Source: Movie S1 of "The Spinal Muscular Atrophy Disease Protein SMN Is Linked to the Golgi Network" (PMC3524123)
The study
The authors use fixed and live imaging, cell fractionation and electron microscopy to ask how cytoplasmic granules containing SMN (Survival of Motor Neuron protein) relate to the Golgi apparatus in NSC34 cells, a mouse motor neuron-like line.

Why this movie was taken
It is the live two-colour recording in a neurite of differentiated NSC34 (NSC34D) cells, with no drug or knockdown. Cells were transiently co-transfected about 24 h earlier with EGFP-SMN (green, SMN granules) and dsRed-monomer-β1,4-galactosyltransferase (red, trans-Golgi marker). Both proteins are introduced by transfection. Z-stacks (z = 8) were taken about every 10 s on a deconvolution microscope with a 60× objective at 37 °C and rebuilt in three dimensions. There is one panel: a selected neurite region inside a white box with tick marks, a clock at bottom left and a time colour bar at bottom right. The clock runs from 0 to about 14 min 48 s. No scale is stated for the movie.

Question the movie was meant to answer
How are the SMN and trans-Golgi marker signals positioned relative to each other in three dimensions over time, and how does each move?

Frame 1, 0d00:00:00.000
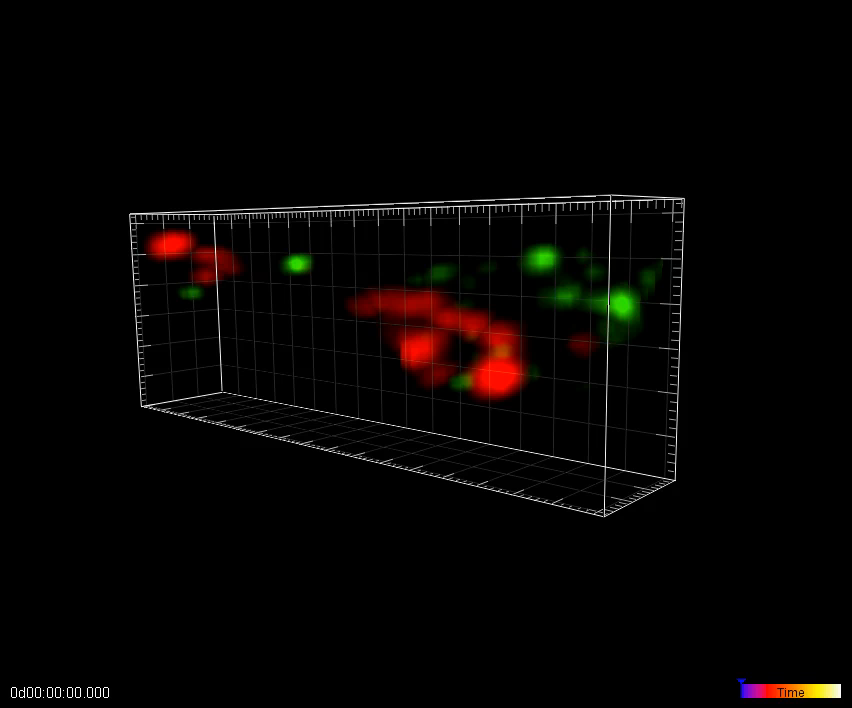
This stretch of neurite holds two cytoplasmic systems, secretory membrane and SMN granules, which at the start are mostly separate but touch in a few places. Galactosyltransferase is a membrane-anchored trans-Golgi enzyme, so its marker should show Golgi-derived elements that have entered the neurite, either stationary outposts or carriers. Here they form a curved, connected-looking chain with two intense bodies, plus a smaller cluster further along and a faint isolated element.

SMN has no membrane anchor. It is best known for assembling spliceosomal snRNPs, but in other neurons SMN granules also travel along neurites with RNA-binding proteins and mRNA, and SMN binds the COPI coat subunit α-COP, a plausible link to Golgi membrane. Here EGFP-SMN sits in discrete granules of unequal brightness, suggesting differing SMN content. The brightest lie clear of the Golgi marker, while a few dim ones adjoin the largest Golgi body and one overlaps it.

That overlap could mean attachment, chance proximity in a narrow process, or granules simply lined up along this viewing direction. The time series will test whether neighbouring signals stay together, move together or separate. One frame cannot show motion, and overexpression may enlarge granules or alter their number.

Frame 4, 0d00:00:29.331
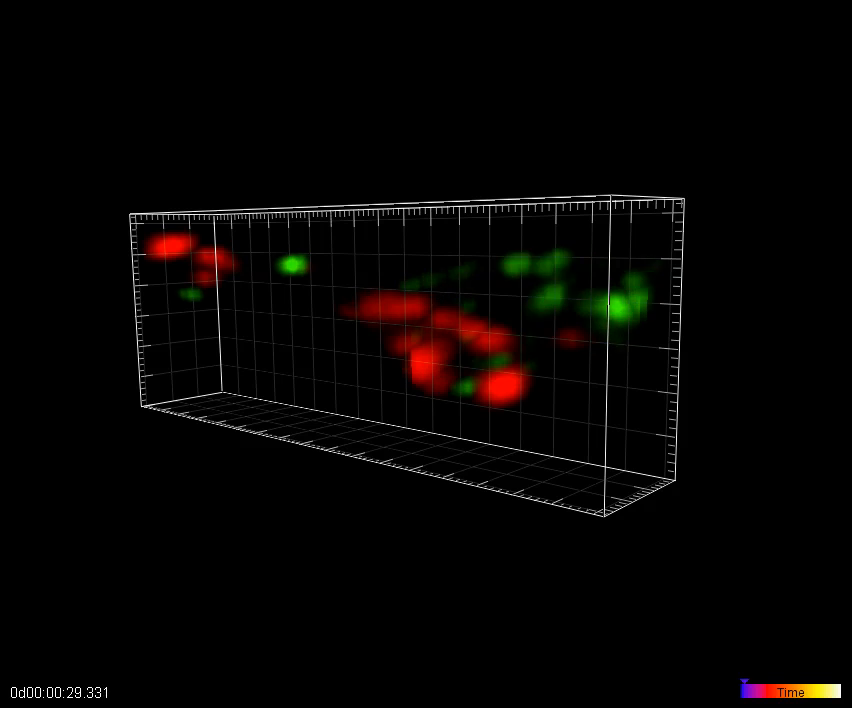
The Golgi elements reshape while staying roughly in place, and the SMN granules beside them stay put, whereas SMN granules away from the Golgi marker rearrange more. Over these 29 s the largest Golgi body draws slightly away from the chain, and the marker bridging them fades. That could be a thinning or breaking membrane tubule, or two neighbouring elements shifting apart. The SMN granule that overlapped this junction now shows as a separate signal in the gap, so the overlap was at least partly superposition or blur, not mixing in one compartment. It and the granule on the body's flank remain next to the body, which fits tethering but also simple confinement.

Among the Golgi-free granules, one bright SMN body lengthens by about 10 s and is replaced by dimmer, separate granules. It may have divided, or closely packed granules may have parted; 10 s sampling cannot decide. The isolated bright granule barely shifts, so being free of Golgi marker does not by itself mean being mobile.

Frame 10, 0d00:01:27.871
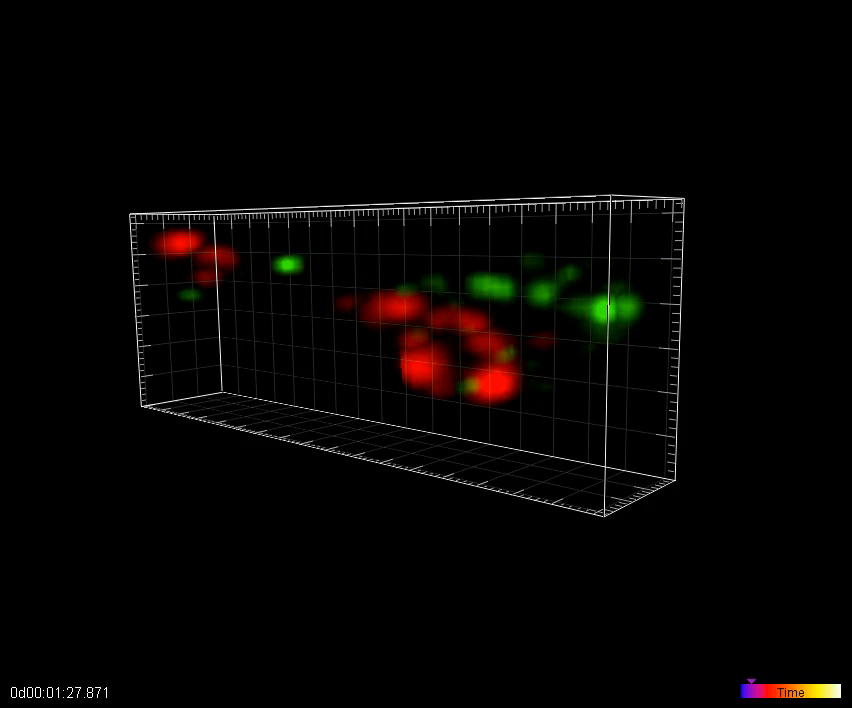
The Golgi cluster tightens around two SMN granules that hardly move. The marker-poor gap beside the largest Golgi body narrows again, so the earlier fading of the bridge was not a lasting separation. The granule in that gap now overlaps Golgi marker. In the last 20 s or so the body itself shifts toward its flank granule until their signals overlap. Both granules have now kept their places for about a minute, but their spacing from the body varies, which suggests a loose tether or shared confinement rather than rigid attachment. Overlap could still reflect limited depth resolution.

The faint isolated Golgi element moves toward the chain for about 20 s, then stalls; this could be a brief motor-driven run or slow drift.

Among the Golgi-free SMN granules, the pair nearest the chain shifts toward it and repeatedly changes outline, probably as small granules cluster and part. Their larger neighbouring cluster and the distant bright granule stay almost fixed.

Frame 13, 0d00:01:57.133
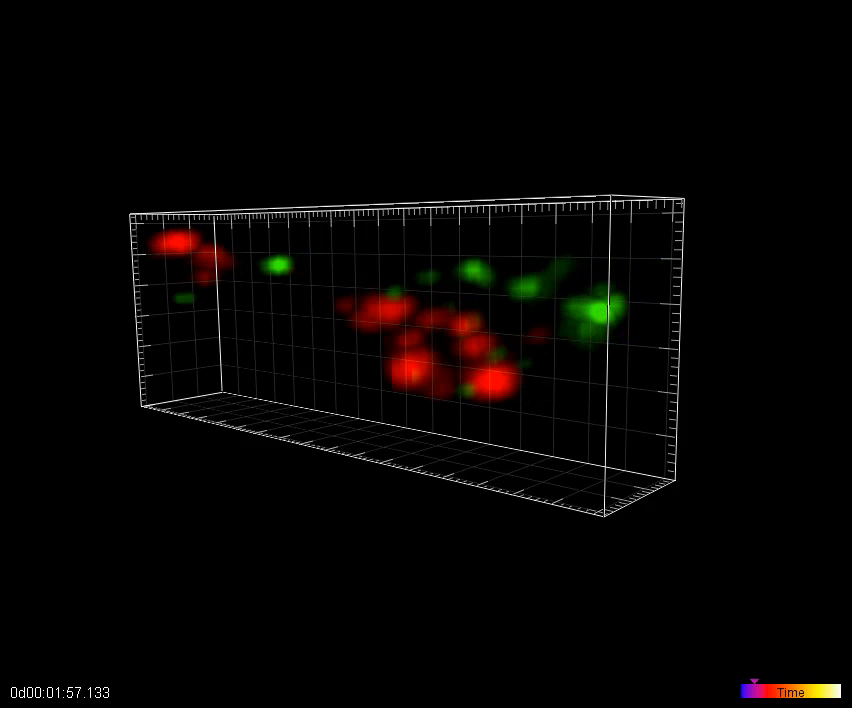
The Golgi-associated SMN granules stay with their membranes, while the Golgi-free pool keeps reorganising. The upper Golgi element and the small SMN granule on its edge shift the same way by similar amounts. That suggests attachment, but the distant Golgi-free granule shifts in that direction too, so part of this may be movement of the neurite itself. The two granules beside the largest Golgi body also stay close to it, with less overlap, which favours contact at the surface over mixing in one compartment. Faint SMN signal appears over the second intense body as it fades from the element just above, possibly a granule moving along Golgi membrane, though depth overlap could mimic this. The chain looks more beaded, as if tubules were thinning between still-adjacent elements.

Among the Golgi-free granules, the elongated body nearest the chain becomes a compact granule within 10 s. The larger cluster briefly extends a dim granule, then draws together; the earlier description of it as almost fixed no longer holds. Granules probably cluster and part here, but fusion cannot be resolved.

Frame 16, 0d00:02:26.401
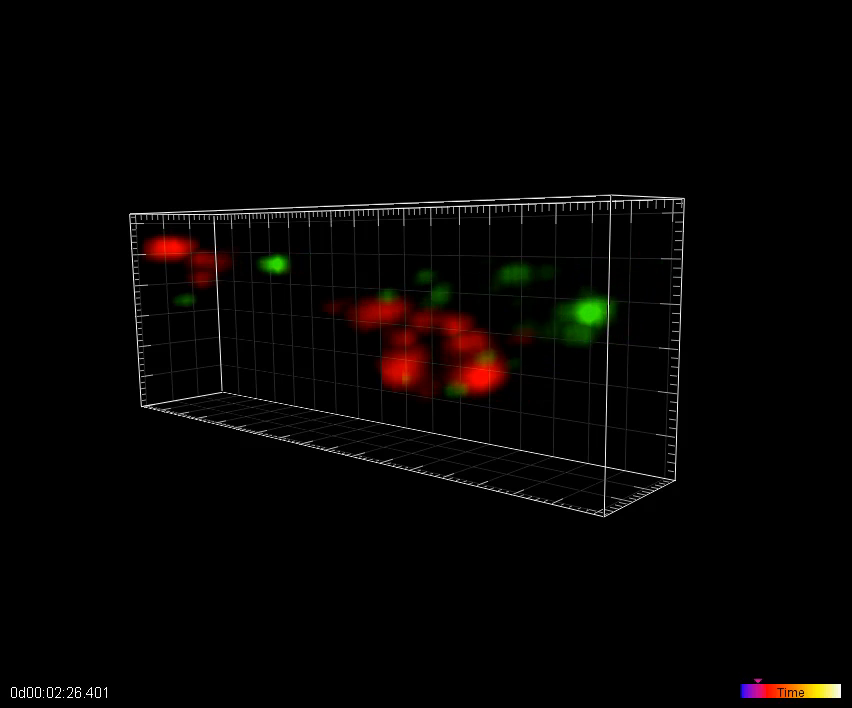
Most of the Golgi cluster and its SMN granules now shift together, while two Golgi-free SMN granules go their own ways. The largest Golgi body and both adjoining granules move by similar amounts in the same direction, as do the upper Golgi element and its edge granule. The big Golgi-free SMN cluster shifts that way too, so much of this is probably the neurite or sample drifting. Shared direction alone therefore does not show attachment; the better evidence is that these pairs have stayed neighbours. The gap granule overlaps the body more again, while the flank granule stays at its edge.

Of the free granules, one shifts abruptly toward the Golgi chain by about 2:17, then dims without reaching it. Its neighbour briefly enlarges, then shifts away from the chain and dims. Opposite moves cannot be common drift; brief motor-driven runs or exchange of material could explain them. The faint SMN signal over the second body changes place and strength erratically, so the earlier idea that it travels along Golgi membrane remains unsupported.

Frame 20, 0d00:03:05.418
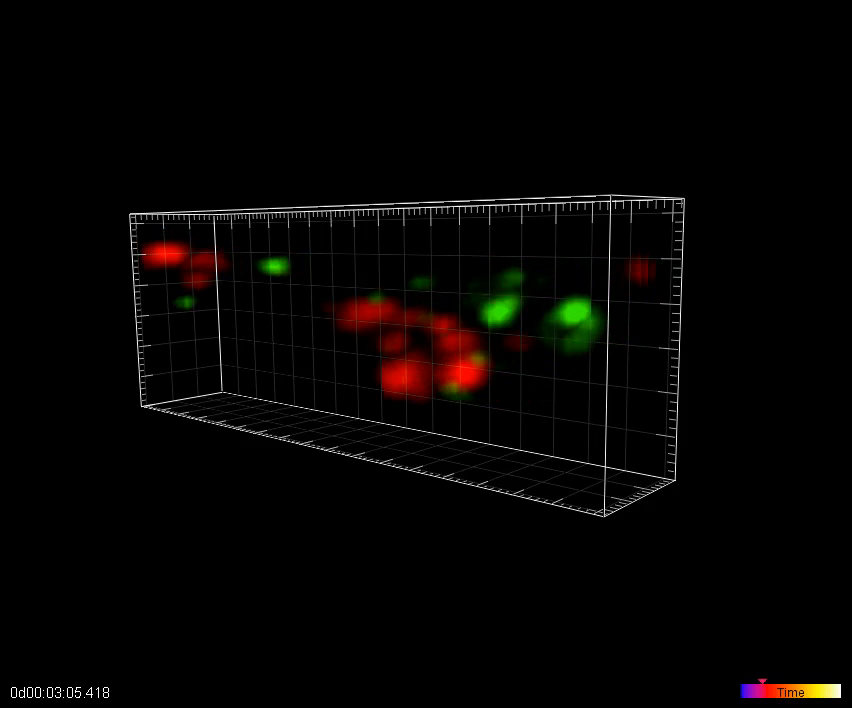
A Golgi-free SMN granule probably makes a brief contact with the Golgi chain. The small granule that had approached it disappears by 2:36 as SMN signal appears over the chain, so the earlier note that it dimmed without reaching the chain was probably premature. The signal then lies at the chain's outer edge, and by 3:05 a much brighter, compact granule sits clear of it while the free SMN body beyond dims. Release from the membrane, transfer from that body, or convergence of two granules in depth could explain this; the 10 s gaps hide which.

The Golgi also compacts: the largest body closes on the second one, their spacing falling by about a fifth since 2:26, because the second body and the distant free granule do not follow the shift. The two SMN granules at the largest body stay with it as it moves, and the upper element's edge granule moves with its membrane. Whole-sample drift explains this less well; local attachment gains some support, though the large free SMN cluster moves similarly.

A Golgi-marker element appears faintly at the far end beyond the SMN cluster by 2:36 and brightens. Its striped, flat-cut edge places it at the limit of the reconstruction, so it is probably membrane coming in from another depth.

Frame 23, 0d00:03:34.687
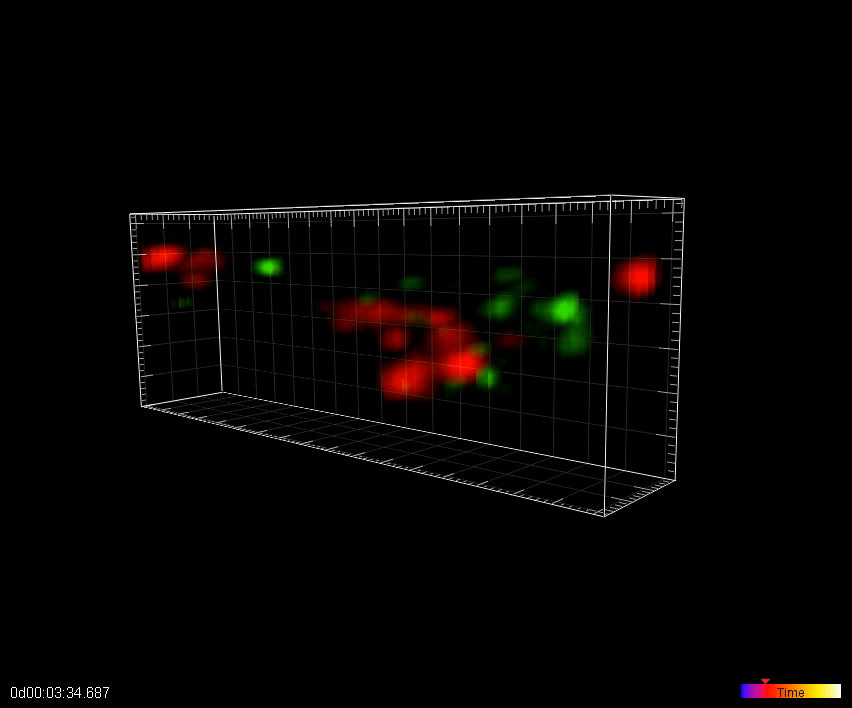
A third SMN granule probably reaches the largest Golgi body, supplied by the Golgi-free pool. The bright compact SMN granule near the chain spreads into dimmer parts by 3:15. By 3:25 a small SMN signal lies at the chain's outer edge, and at 3:35 a brighter granule abuts the body's lower side, while the parent cluster stays dim. A detached granule captured by the membrane and sliding along its surface would fit, but with 10 s gaps the two sightings could be different granules, or one rising from another depth.

The gap and flank granules remain beside this body as it shifts up toward the chain, a movement the second body does not share, which again favours local attachment. Most other structures, including free SMN granules, slip slightly the same way along the neurite, probably drift.

The far-end Golgi element brightens steadily with little displacement, consistent with membrane entering the imaged volume, though accumulation of marker there is possible.

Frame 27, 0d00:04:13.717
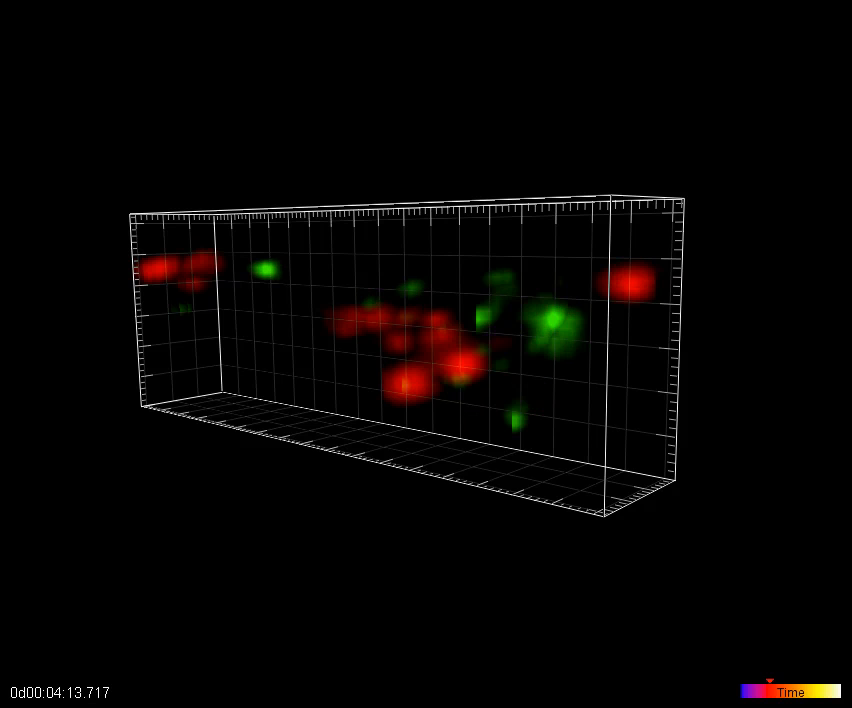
The third SMN granule leaves the largest Golgi body, so the capture proposed earlier is better read as a passing contact. By 3:44 the granule is gone from the body's edge and an elongated SMN signal lies well clear of it. This is probably the same granule, perhaps stretched because it moved while the stack was being taken. It then rounds up, drifts further away and swings partly back by 4:13, shrinking and dimming. One fast step followed by slow wandering suggests a short motor-driven run or release, then loose confinement.

The body's two resident granules do not follow. The one beneath it overlaps Golgi marker more by 4:13, while the one on the opposite side dims but stays. This contrast supports longer-lived attachment for some granules, though not all.

The large Golgi-free SMN cluster draws its dimmer parts around a bright core, apparently regrouping. The far-end Golgi element now shows more of its outline and shifts toward the chain, while the chain itself hardly moves. The SMN cluster beside it shifts the same way at least as far, so movement shared by this part of the neurite is as likely as transport of a single carrier.

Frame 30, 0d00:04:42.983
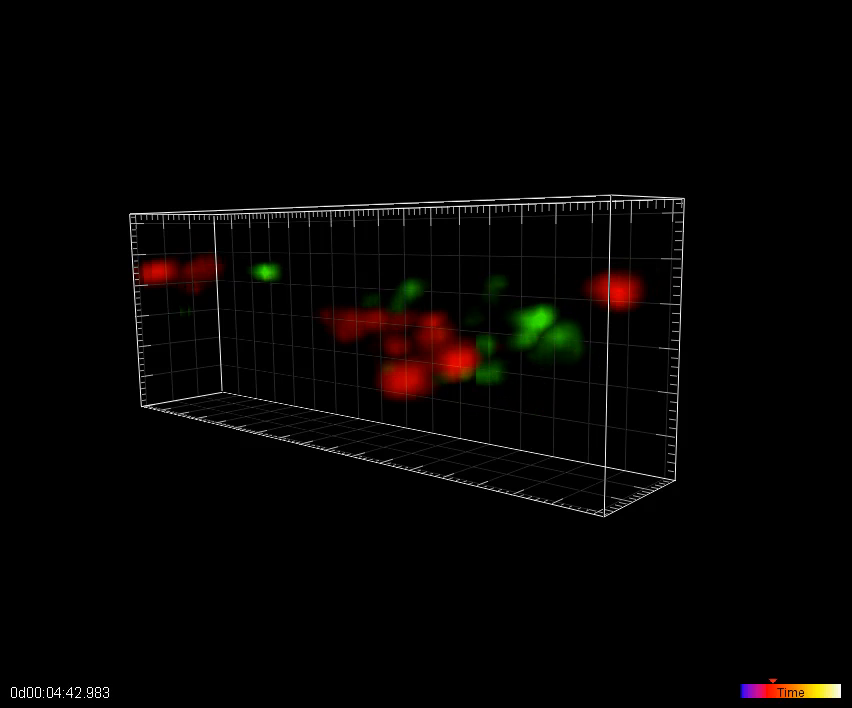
The Golgi-free SMN pool comes back to the membrane: the wandering granule turns round and returns to the Golgi body nearest the large SMN cluster. It moves closer in successive steps, the largest after 4:33, and ends beside the body as a broader, dimmer signal, where it may have joined a faint granule already there. The SMN granule next to the chain steps down by 4:23, then settles against the same body. Return after release suggests repeated, reversible contact, by weak surface binding or confined wandering; the flat cut edges in the reconstruction make fusion and exact contact unreliable.

The SMN signal over the neighbouring Golgi body persists to 4:33, then nearly vanishes, so even a long-lived association may weaken, or the granule may have shifted in depth.

The regrouping of the large SMN cluster does not last: it separates into a brighter lobe facing the chain and a dimmer one behind. The far-end Golgi element shifts further toward the chain until 4:33, then halts. The SMN cluster moves the same way by as much, and both move more than the chain, so a shared shift of this stretch of neurite explains it as well as slow carrier transport would.

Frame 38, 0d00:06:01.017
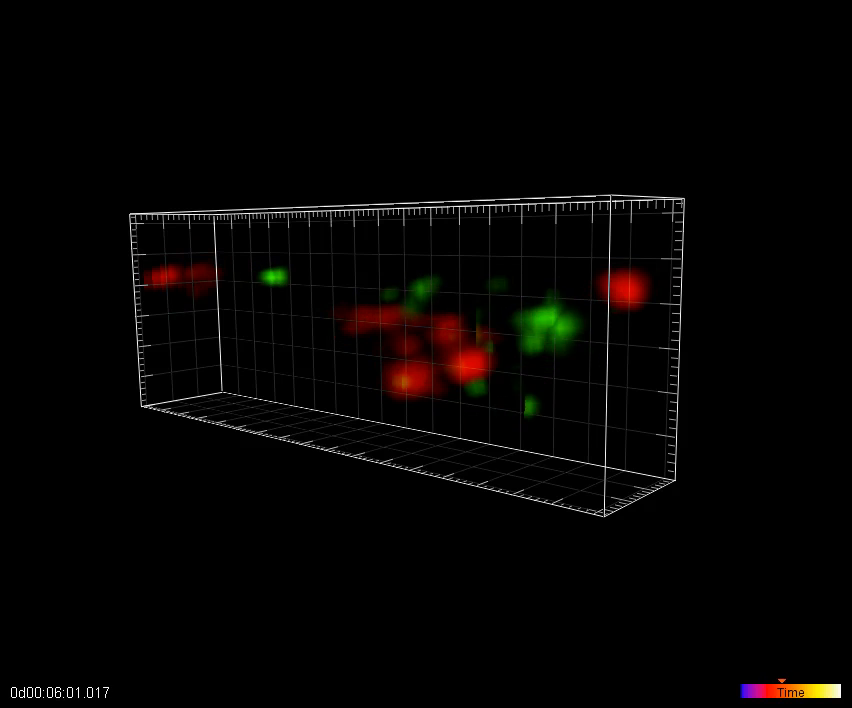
SMN granules make their closest contact yet with a Golgi body, then at least part of that SMN leaves again. The returned granule moves onto the body nearest the large SMN cluster by 5:12, and its signal overlaps the Golgi marker heavily until 5:31, spreading along one side. By 5:41 the overlap has gone: a compact granule abuts the body's edge while dim SMN remnants stay on the body, and the granule then lies further off at 5:51 and 6:01. Docking for 20-30 s, followed by release and stepwise departure, would fit reversible binding. Passage in front of the body, and a different granule appearing from another depth, remain possible.

SMN signal is back at the neighbouring Golgi body by 4:52 and lies within its outline to 6:01, except for a near-absence at 5:41. Its disappearances are therefore brief, and because the signal ends in a flat cut edge, small shifts in depth could cause them; longer-lived association remains possible.

The large SMN cluster merges its lobes, then becomes lobed again. The far-end Golgi element now only shares the general drift.

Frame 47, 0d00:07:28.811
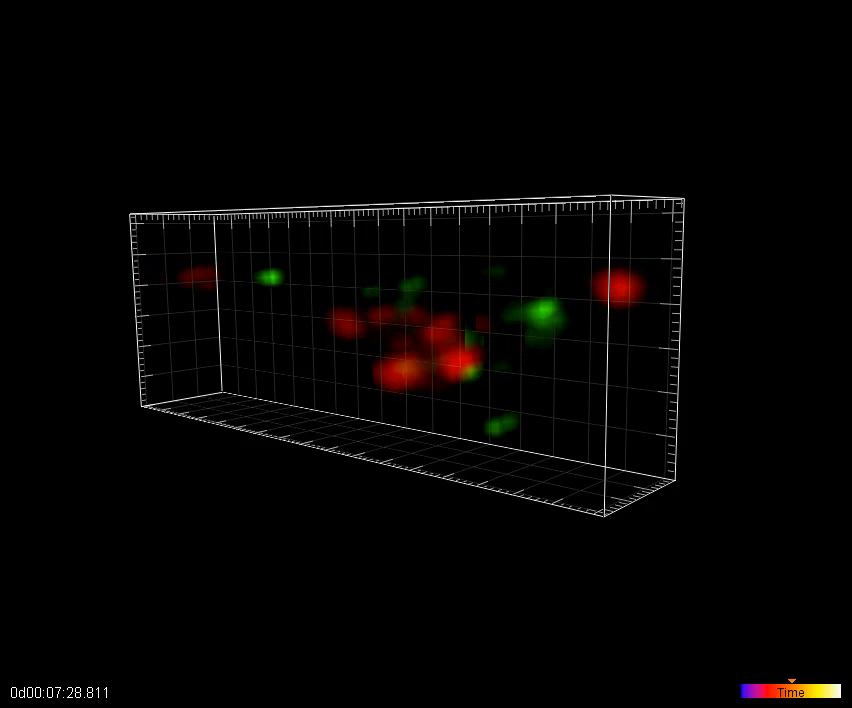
SMN signal extends from one Golgi body toward its neighbour while another SMN granule stays on the neighbour's underside, so some SMN remains close to Golgi membrane even as it rearranges. The signal spreads across the second body by 6:30, nearly spans the gap to the body nearest the large SMN cluster by about 7:00, is almost gone at 7:19 and is back, weaker, over the second body at 7:28. A granule sliding along a thin connecting membrane could do this, but so could two granules overlapping in depth; the flicker and the signal's flat cut edge suggest that it lies at the limit of the imaged depth. The underside granule now overlaps the marker more and follows its body, favouring longer-lived attachment.

The released granule stretches, rounds up and stretches again, but hovers at a similar distance without re-docking, more like loose confinement than directed transport. The large Golgi-free SMN cluster shrinks to a compact bright core with dim extensions, through compaction, loss of granules or movement in depth.

The chain's outer segment rounds into a nearly separate element, probably as the membrane between thins. At that end of the region, the outermost Golgi element fades away, perhaps leaving the volume; bleaching alone would not spare the others.

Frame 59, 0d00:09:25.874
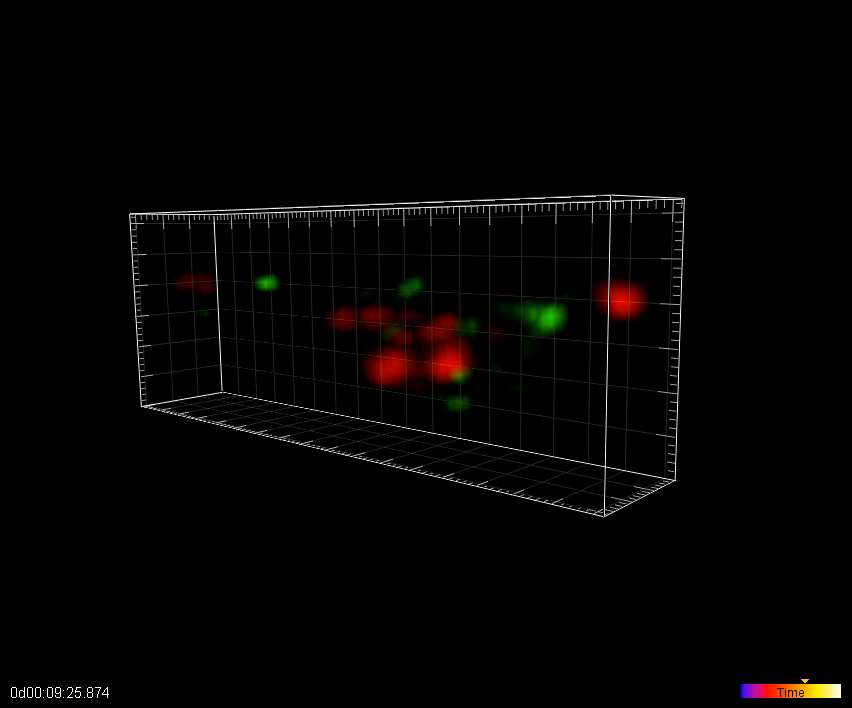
SMN granules keep making reversible contacts with Golgi membrane, and the released granule finally returns to the body nearest the large SMN cluster. It approaches through 8:27 and, by 8:46, is gone from its detached position as SMN signal brightens and bulges from the body's underside. A detached granule is seen again by 8:56, so any contact lasts only about 10 s; it lies somewhat closer at 9:25. The earlier lack of re-docking was therefore only a pause. Brief docking and release would fit weak surface binding, but a different granule surfacing from another depth is possible. The underside SMN signal persists throughout, supporting a longer-lived association there.

The neighbouring Golgi body loses its SMN signal by 7:48 and does not regain it, while faint SMN signal shows on the facing side of the first body until 8:27. Transfer is possible, but unproven. SMN at that body's outer edge shifts to the upper Golgi element by 9:06, perhaps along its surface.

The Golgi-free cluster draws out into a bright core and a dimmer chain-facing lobe, then partly regroups.

